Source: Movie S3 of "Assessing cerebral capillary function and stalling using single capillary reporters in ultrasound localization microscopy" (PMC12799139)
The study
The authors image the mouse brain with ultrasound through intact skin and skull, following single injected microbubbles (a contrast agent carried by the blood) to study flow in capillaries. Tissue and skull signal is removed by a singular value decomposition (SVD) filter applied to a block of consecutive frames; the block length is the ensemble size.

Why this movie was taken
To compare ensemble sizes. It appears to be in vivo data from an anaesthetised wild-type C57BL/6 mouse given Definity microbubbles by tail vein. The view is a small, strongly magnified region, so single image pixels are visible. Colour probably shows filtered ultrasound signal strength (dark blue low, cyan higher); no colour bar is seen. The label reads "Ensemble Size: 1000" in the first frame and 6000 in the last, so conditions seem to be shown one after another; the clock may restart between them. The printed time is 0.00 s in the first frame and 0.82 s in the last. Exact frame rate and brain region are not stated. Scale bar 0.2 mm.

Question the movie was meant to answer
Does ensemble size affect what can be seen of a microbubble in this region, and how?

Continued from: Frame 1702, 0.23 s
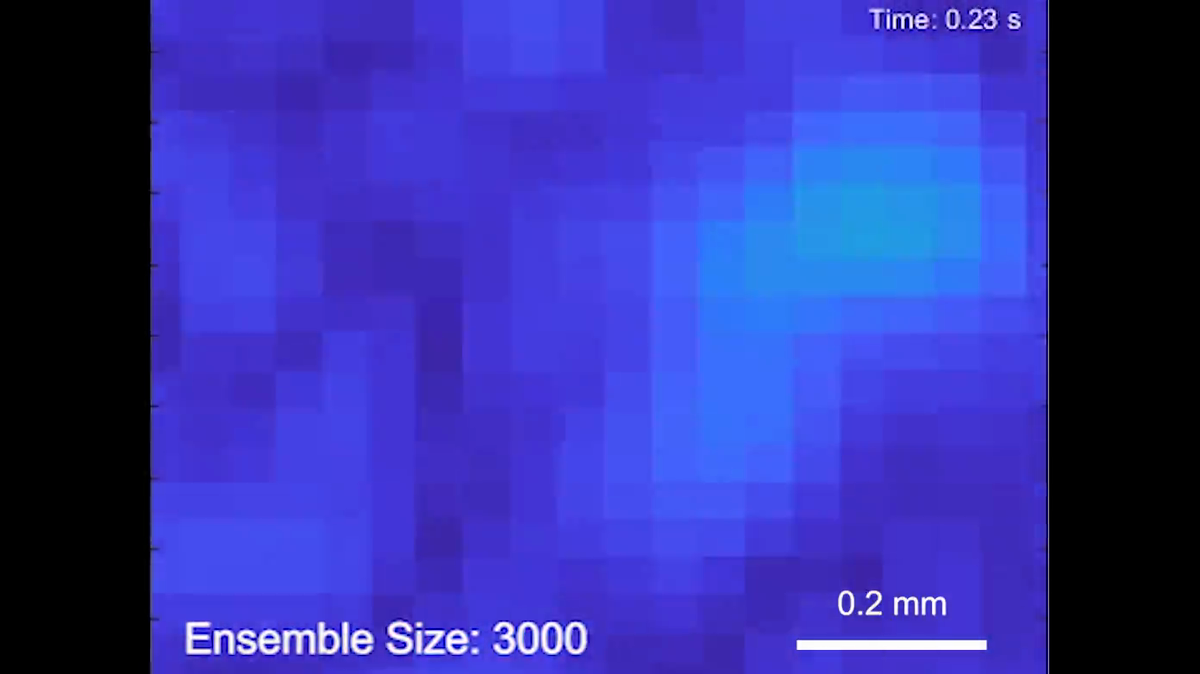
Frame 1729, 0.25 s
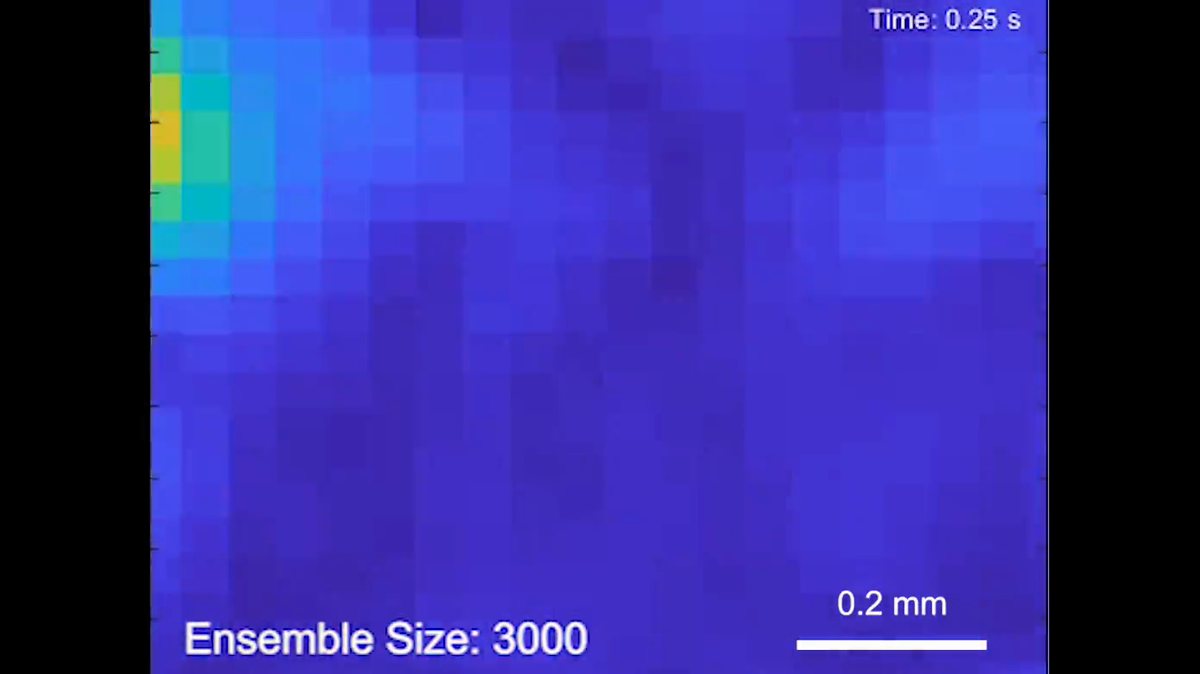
The main microbubble is probably arriving at the region's edge in fast blood, just as a fainter passage on the opposite side ends. The weak joined pair breaks up as it did at 2000 frames. Its part near the middle sinks to background, while its brighter part moves about 0.13 mm outward by 0.24 s, roughly 10 mm/s or more if the clock is real time, then fades at the edge. A bubble leaving through a small arteriole or venule, or tilting out of the imaging slice, would fit; replayed noise is less likely to keep this course at each block length.

The middle stays dark even with 3000 frames, which should spare a stationary bubble better than 2000, so nothing suggests a bubble waiting in a capillary there.

The arriving echo is only a hint at first, then strong within the same printed hundredth of a second. This abrupt onset suits rapid delivery rather than capillary creep. Its timing matches the bubble that later braked at 2000 frames, but it has yet to travel inward here.

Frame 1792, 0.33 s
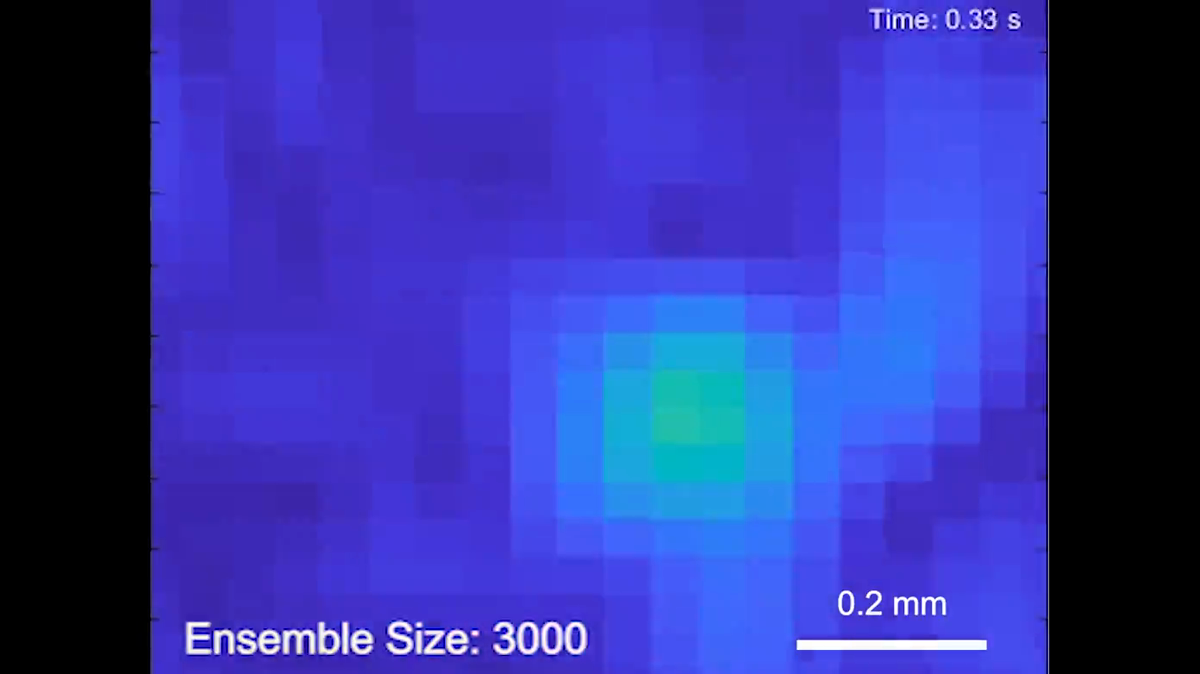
The blood is delivering the main microbubble again, and it brakes in steps rather than stopping abruptly, as expected if plasma leaves a fast arteriole for progressively narrower branches. If the clock is real time, its echo runs inward at over 10 mm/s up to 0.28 s and slows to roughly 5-7 mm/s by 0.31 s. By 0.33 s its advance has nearly ended, so the bubble is probably entering the capillary bed.

Its echo weakens sharply after 0.29 s even with 3000 frames, while it is still advancing, and by much the same amount as at 1000 and 2000. This strengthens the case that the first dimming is not the filter's doing: drift toward the edge of the imaging slice is likelier. The companion keeps roughly 0.2 mm ahead, then fades into a diffuse band by 0.33 s. Its spacing again suits a distorted copy of one echo. The slow phase itself remains the test.

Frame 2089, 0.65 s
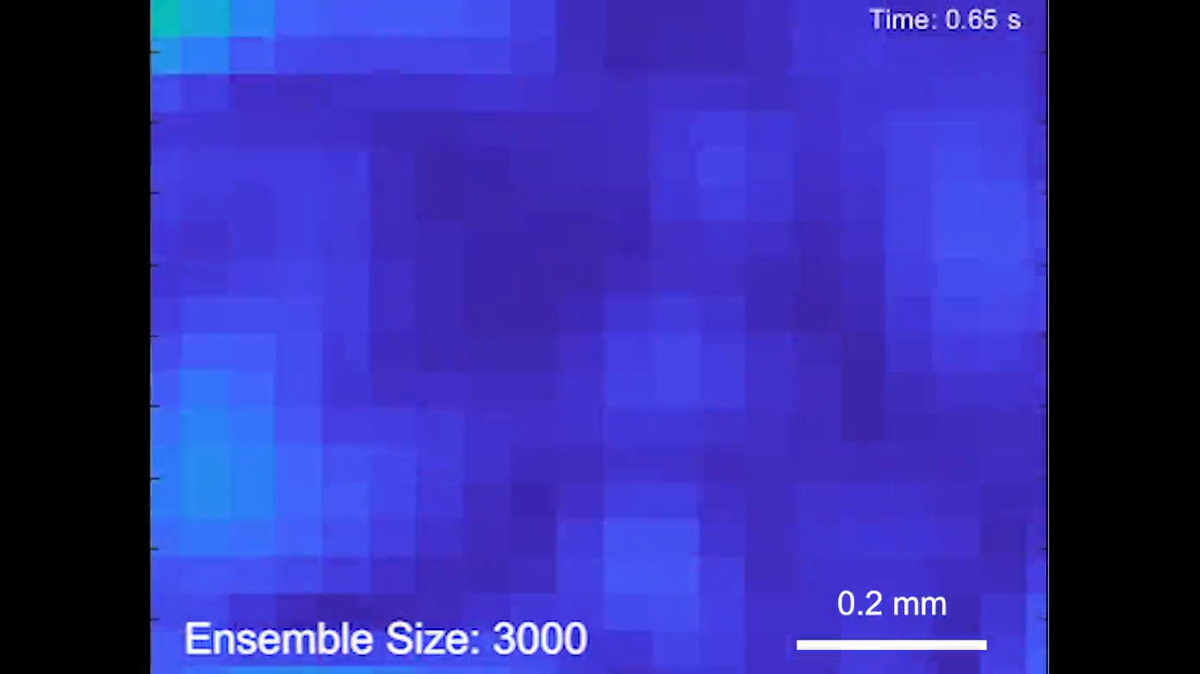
The main microbubble makes what looks like an ordinary capillary passage, with a slow phase that needs no stall. If the clock is real time, its echo turns back slightly by 0.36 s, then creeps sideways by about 0.05-0.07 mm to 0.47 s, near 0.5 mm/s, within the usual capillary range. From about 0.51 s it takes a new direction at roughly 2 mm/s, then covers 0.2 mm by 0.60 s, as expected on reaching a venule, and is gone from the middle by 0.65 s.

Three thousand frames do not prevent the dimming: at 0.43 s the echo sinks to about the level of the strongest background flickers. It never vanishes, however, and stands above the 2000-frame trace, so the longer block keeps more of the slow phase. What is still lost may be slow motion partly filtered out, or the bubble wandering within the slice thickness.

The companion stays 0.2-0.25 mm away, further favouring one distorted echo. The newcomer returns at 0.47-0.49 s, running in at about 10 mm/s within roughly 0.1 mm of the main bubble's course, and merges by 0.50 s. It may follow the same feeding vessel.

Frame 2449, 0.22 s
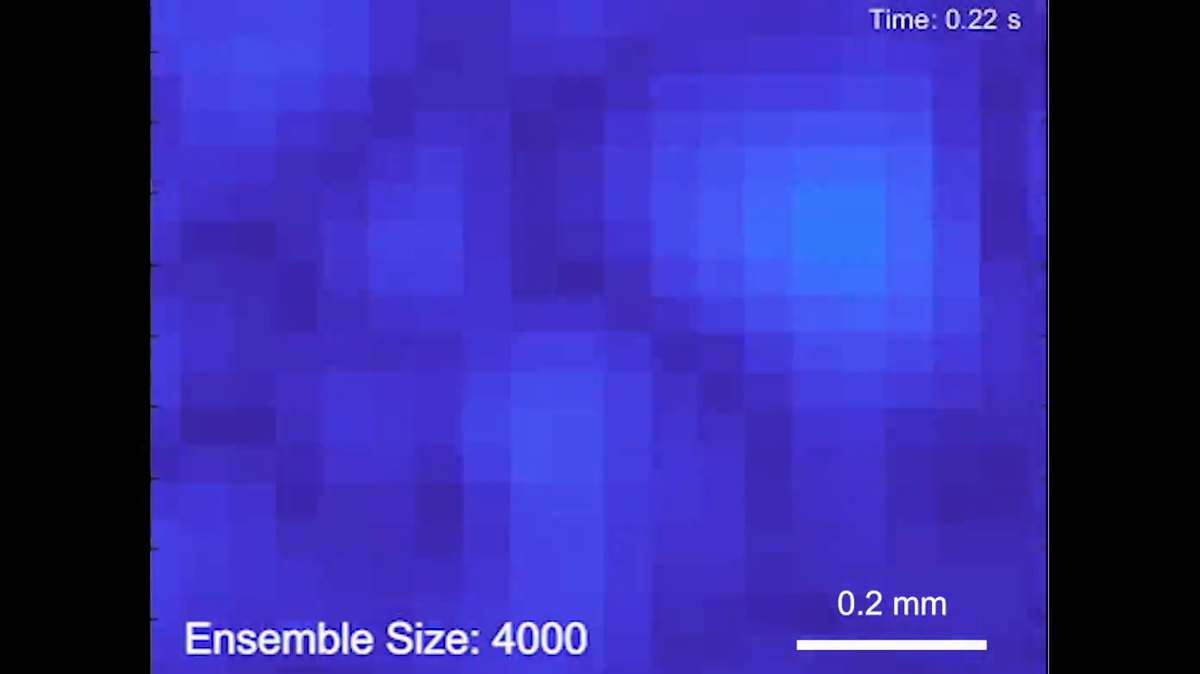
The blood has probably cleared the main microbubble from this patch, and as the same stretch replays at 4000 frames, a fainter early passage begins again. At 3000 frames the middle stays near background at 0.72 and 0.79 s, as expected if plasma has carried the bubble into a draining vessel. At 4000 frames the middle is again quiet through 0.15 s. The brief edge echo at 0.15-0.17 s may be a bubble in a neighbouring vessel.

By 0.22 s an echo has appeared about 0.2 mm inside the opposite edge, where nothing stood out at 0.15 s. Plasma at 1 mm/s would move a bubble only about 0.07 mm in that time, so faster delivery, or entry through the imaging slice, is more likely than capillary creep. It shows one main peak with a faint tail toward the middle, so the joined pair seen at 0.23 s earlier may be a single blurred bubble. Replayed noise remains possible, and 4000 frames has yet to meet the slow phase.

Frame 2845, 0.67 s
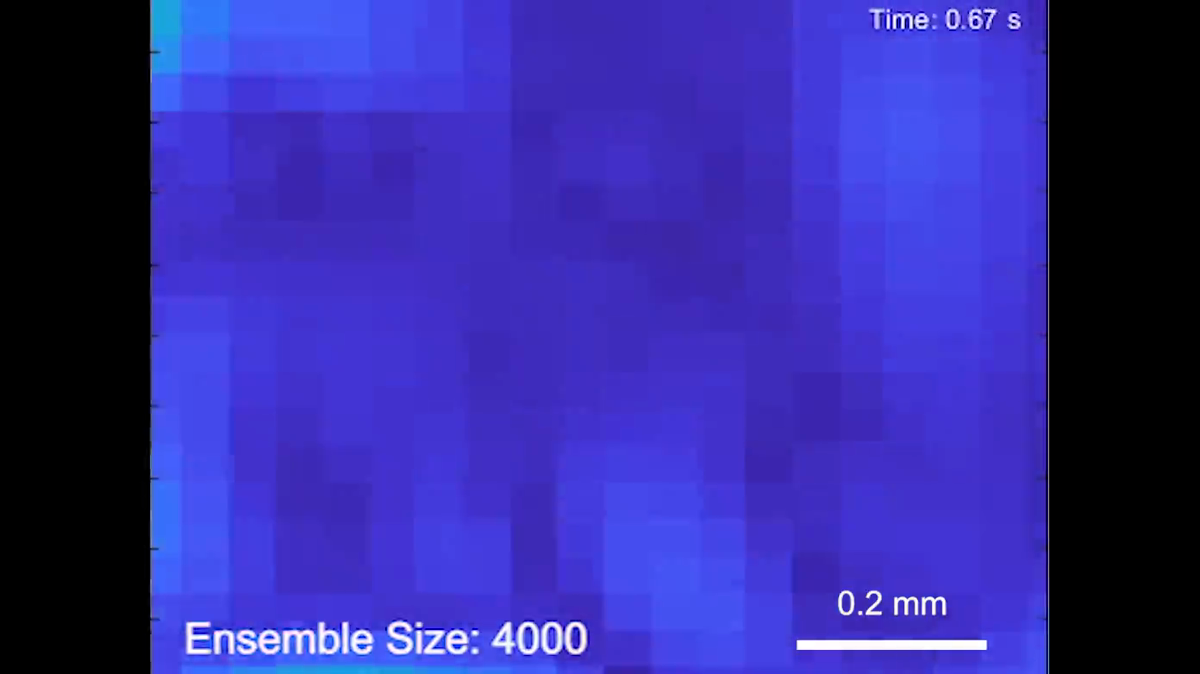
Plasma probably carries the main microbubble through a slow, turning capillary passage, between a fast delivery and a fast exit. If the clock is real time, its echo enters at 0.25 s, runs inward at over 10 mm/s to 0.29 s, and has nearly stopped advancing by 0.32 s. After turning back slightly it shifts only about 0.06 mm net from 0.36 to 0.51 s, within the range of slow capillary flow. It next travels 0.1 mm by 0.59 s, roughly at right angles to its arrival, and has left the middle by 0.67 s. Such a bend suits a winding capillary better than a jerk of the brain.

At 4000 frames the echo weakens at 0.41-0.45 s but stays distinct, slightly stronger than at 3000 and well above the 2000-frame trace. Background noise and the bright entry and exit look alike across these runs, so different display scaling is an unlikely cause. Some dimming persists, so the bubble may also wander within the slice thickness.

The newcomer again runs in at 0.46-0.49 s and merges with the slow echo. The companion keeps its side and a 0.2-0.26 mm spacing as the path turns, favouring one distorted echo over two bubbles in file.

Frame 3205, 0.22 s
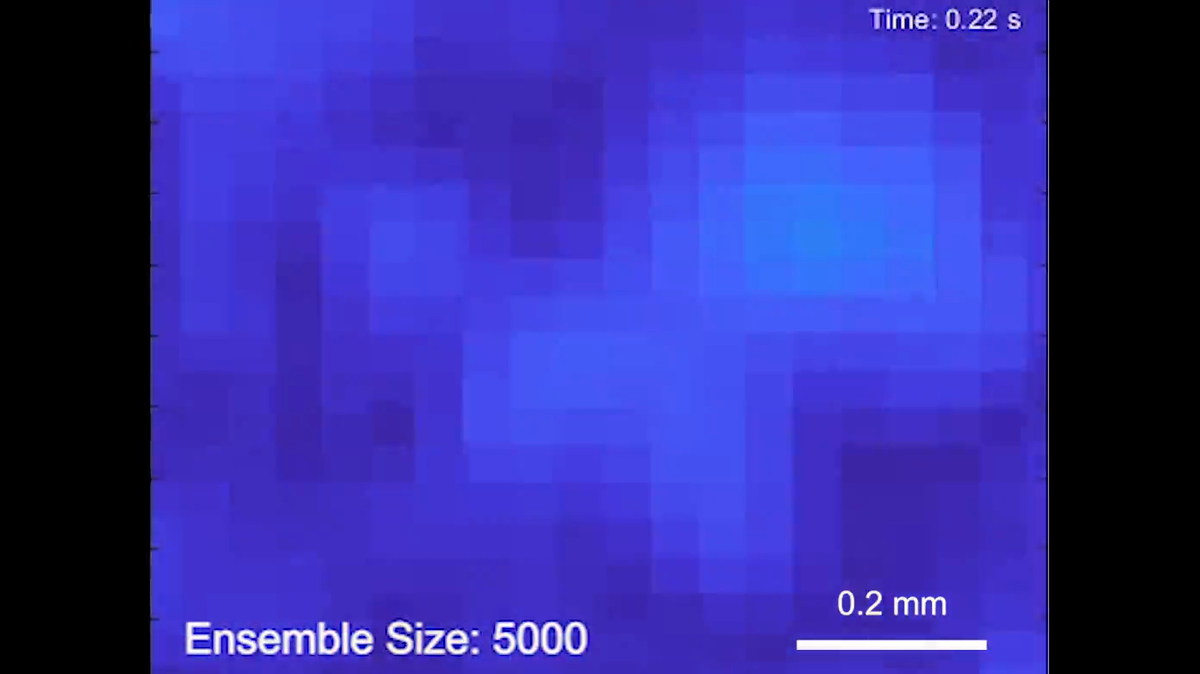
Plasma has probably carried the main microbubble out of this patch: at 4000 frames the corner echo at 0.67 s, perhaps the departing bubble or one in a neighbouring vessel, is gone by 0.73 s, and the middle shows only weak, shifting patches to 0.79 s. As 5000 frames begins, the capillaries near the middle again show no persistent bubble through 0.16 s. If the clock counts original frames, this block spans about five seconds, so a brief stall should be spared better; a bubble stuck far longer could still be removed as tissue.

By 0.22 s the early passage is back about 0.2 mm inside the same edge, so it survives another block length, though a replay is not a new delivery of blood. Its weak tail reaches about 0.3 mm toward the middle with a shoulder there. This makes my single-bubble reading at 4000 less secure: a second faint bubble, a blurred echo or motion remain possible. The slow capillary phase is still to come.

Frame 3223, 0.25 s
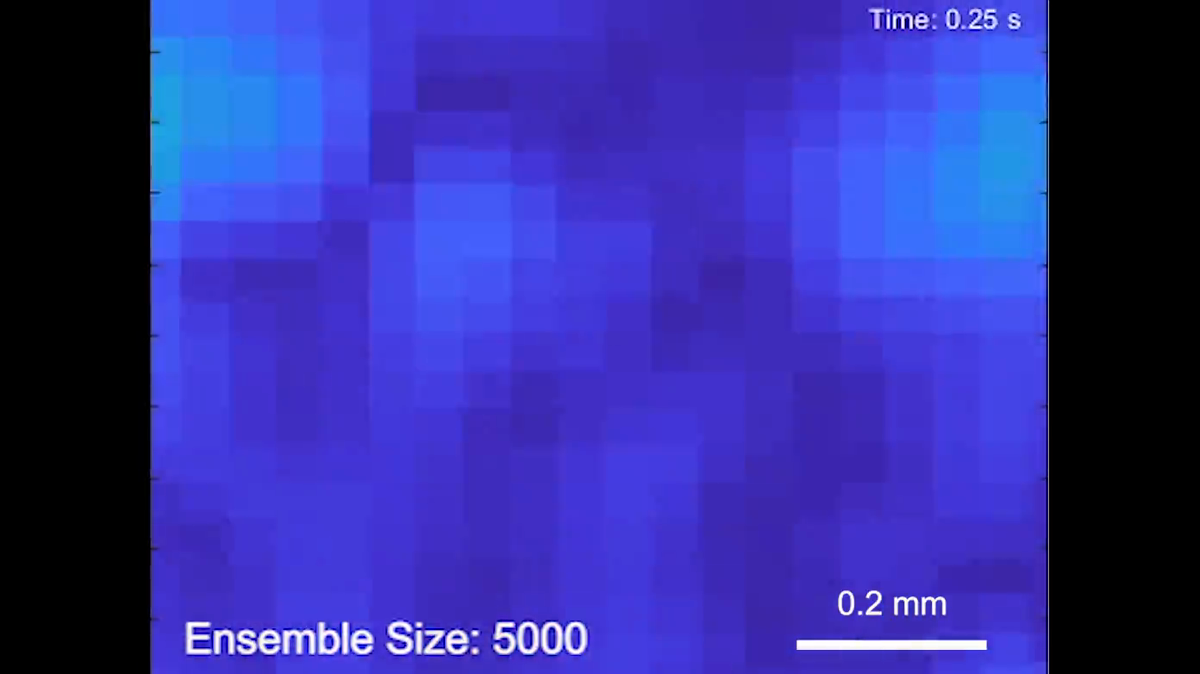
The blood probably sweeps one microbubble out of this patch just as it delivers the main one at the opposite side. If the clock is real time, the early echo moves steadily outward by about 0.2 mm between 0.22 and 0.24 s, near 10 mm/s, brightening on the way. That pace suits a small arteriole or venule rather than a capillary.

Its tail toward the middle is gone by 0.23 s, too soon for a bubble drifting at capillary speed, so blur or noise is likelier than a second bubble in a capillary.

At 0.25 s the outgoing echo is still strong at the edge. At 1000 frames it was as strong at this same instant, so a bubble this fast needs no longer block, and its apparent fading at 2000 and 3000 frames probably reflects a slightly later moment. The main echo, absent at 0.24 s, is now bright some 0.85 mm away, so the two are probably separate bubbles. The weak patch about 0.3 mm inward is probably the main echo's familiar companion.

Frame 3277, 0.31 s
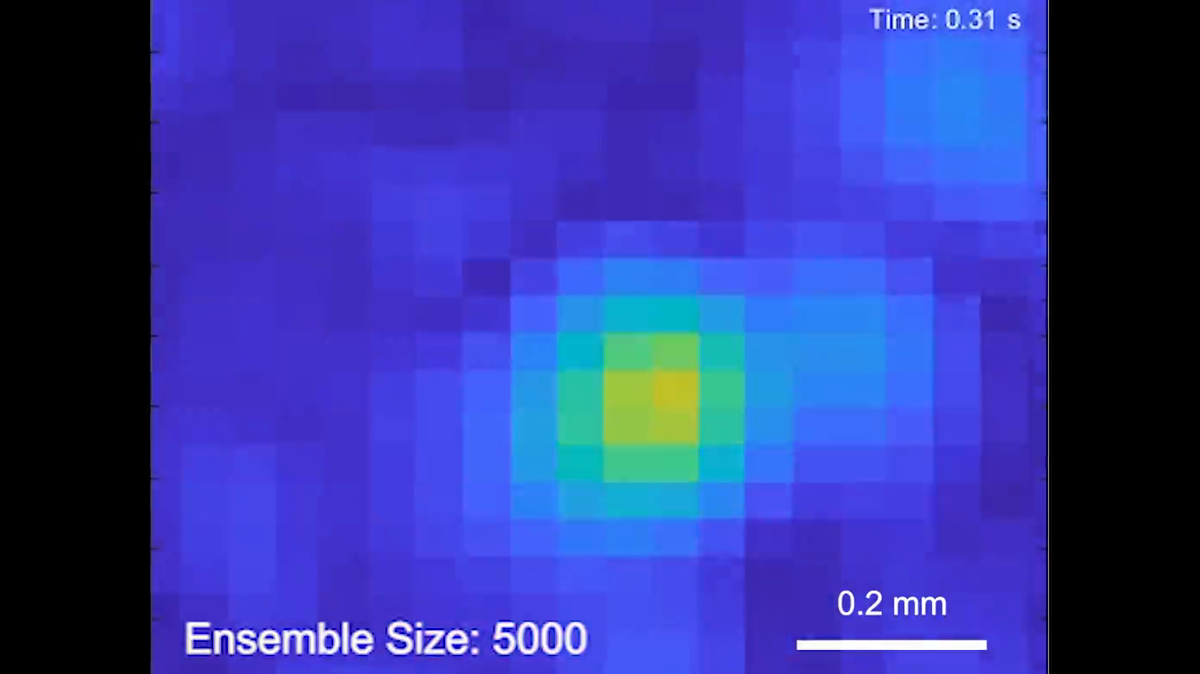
Fast blood carries the main microbubble into this patch and it brakes toward the middle, still upstream of true capillary speed. If the clock is real time, it covers about 0.18 mm between 0.26 and 0.27 s, close to 20 mm/s, then advances at just over 10 mm/s to 0.29 s and roughly 6-8 mm/s by 0.31 s. Falling speed along a one-way path suits an arteriole feeding narrower branches, although a vessel turning through the imaging slice would also look slower.

The echo is already dimming at 0.31 s with 5000 frames, while the bubble still moves. Removal as tissue is therefore a poor explanation for this first loss; drift within the slice is likelier.

The companion keeps 0.2-0.24 mm ahead, and a fainter patch runs alongside about 0.3 mm away from 0.27 to 0.29 s. Such shared motion favours distorted copies of one bubble's echo, perhaps produced by the skull, though the companion's uneven fading leaves a second bubble possible. The outgoing echo has faded by 0.26 s, as expected after leaving.

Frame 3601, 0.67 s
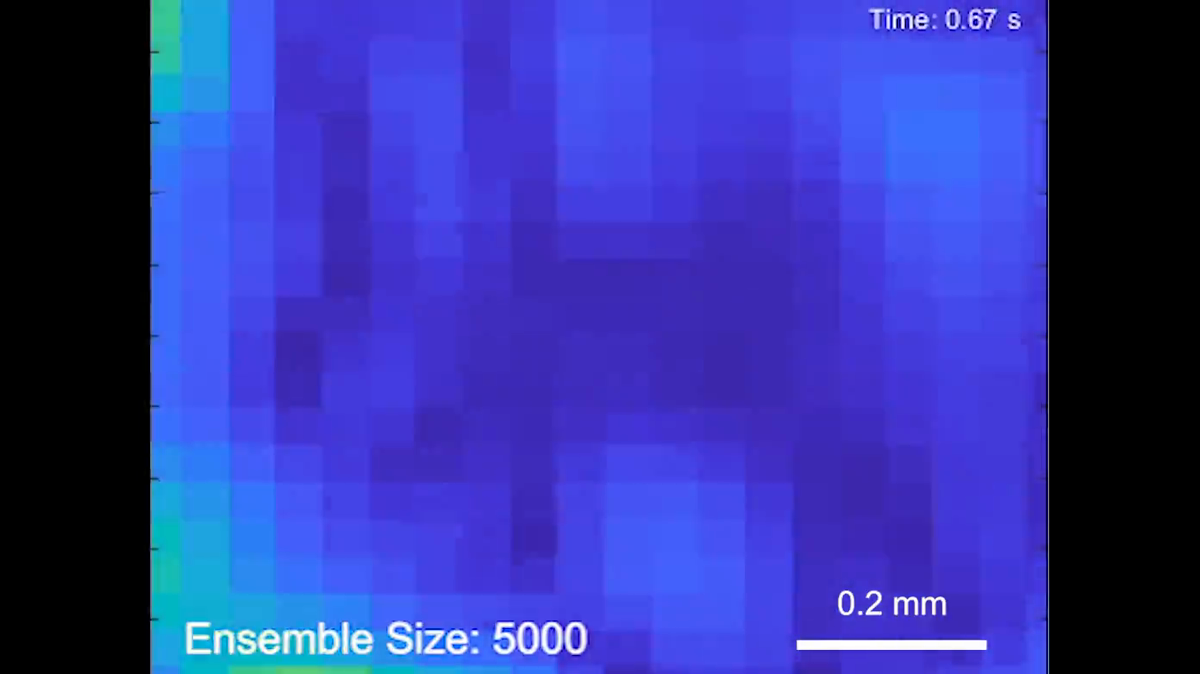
Plasma probably carries the main microbubble through a brief capillary passage and then out into faster blood. If the clock is real time, its echo drifts about 0.07 mm by 0.37 s, falls back by 0.43 s, and ends only about 0.05 mm from its start at 0.49 s, a net 0.25 mm/s. It advances at roughly 2 mm/s to 0.54 s, then covers about 0.3 mm by 0.61 s, over 3 mm/s, and is gone from the middle by 0.67 s. A slowly crossed bend fits, as the same turn back was seen at shorter blocks; a true stall is not required.

At 0.43 s the echo is weak but distinct, much as at 4000 frames, so the extra block length brings no obvious gain. The remaining dimming may come from residual filtering or wandering within the slice thickness.

From 0.46 to 0.50 s the newcomer again runs in at over 10 mm/s and merges with the slow echo, so a second bubble may share the path.

A second patch, seen at 0.54 s about 0.3 mm from the main echo, keeps that spacing to about 0.58 s, like the patch that ran alongside on arrival, so it may be another distorted copy. What lingers there to 0.67 s is close to noise.

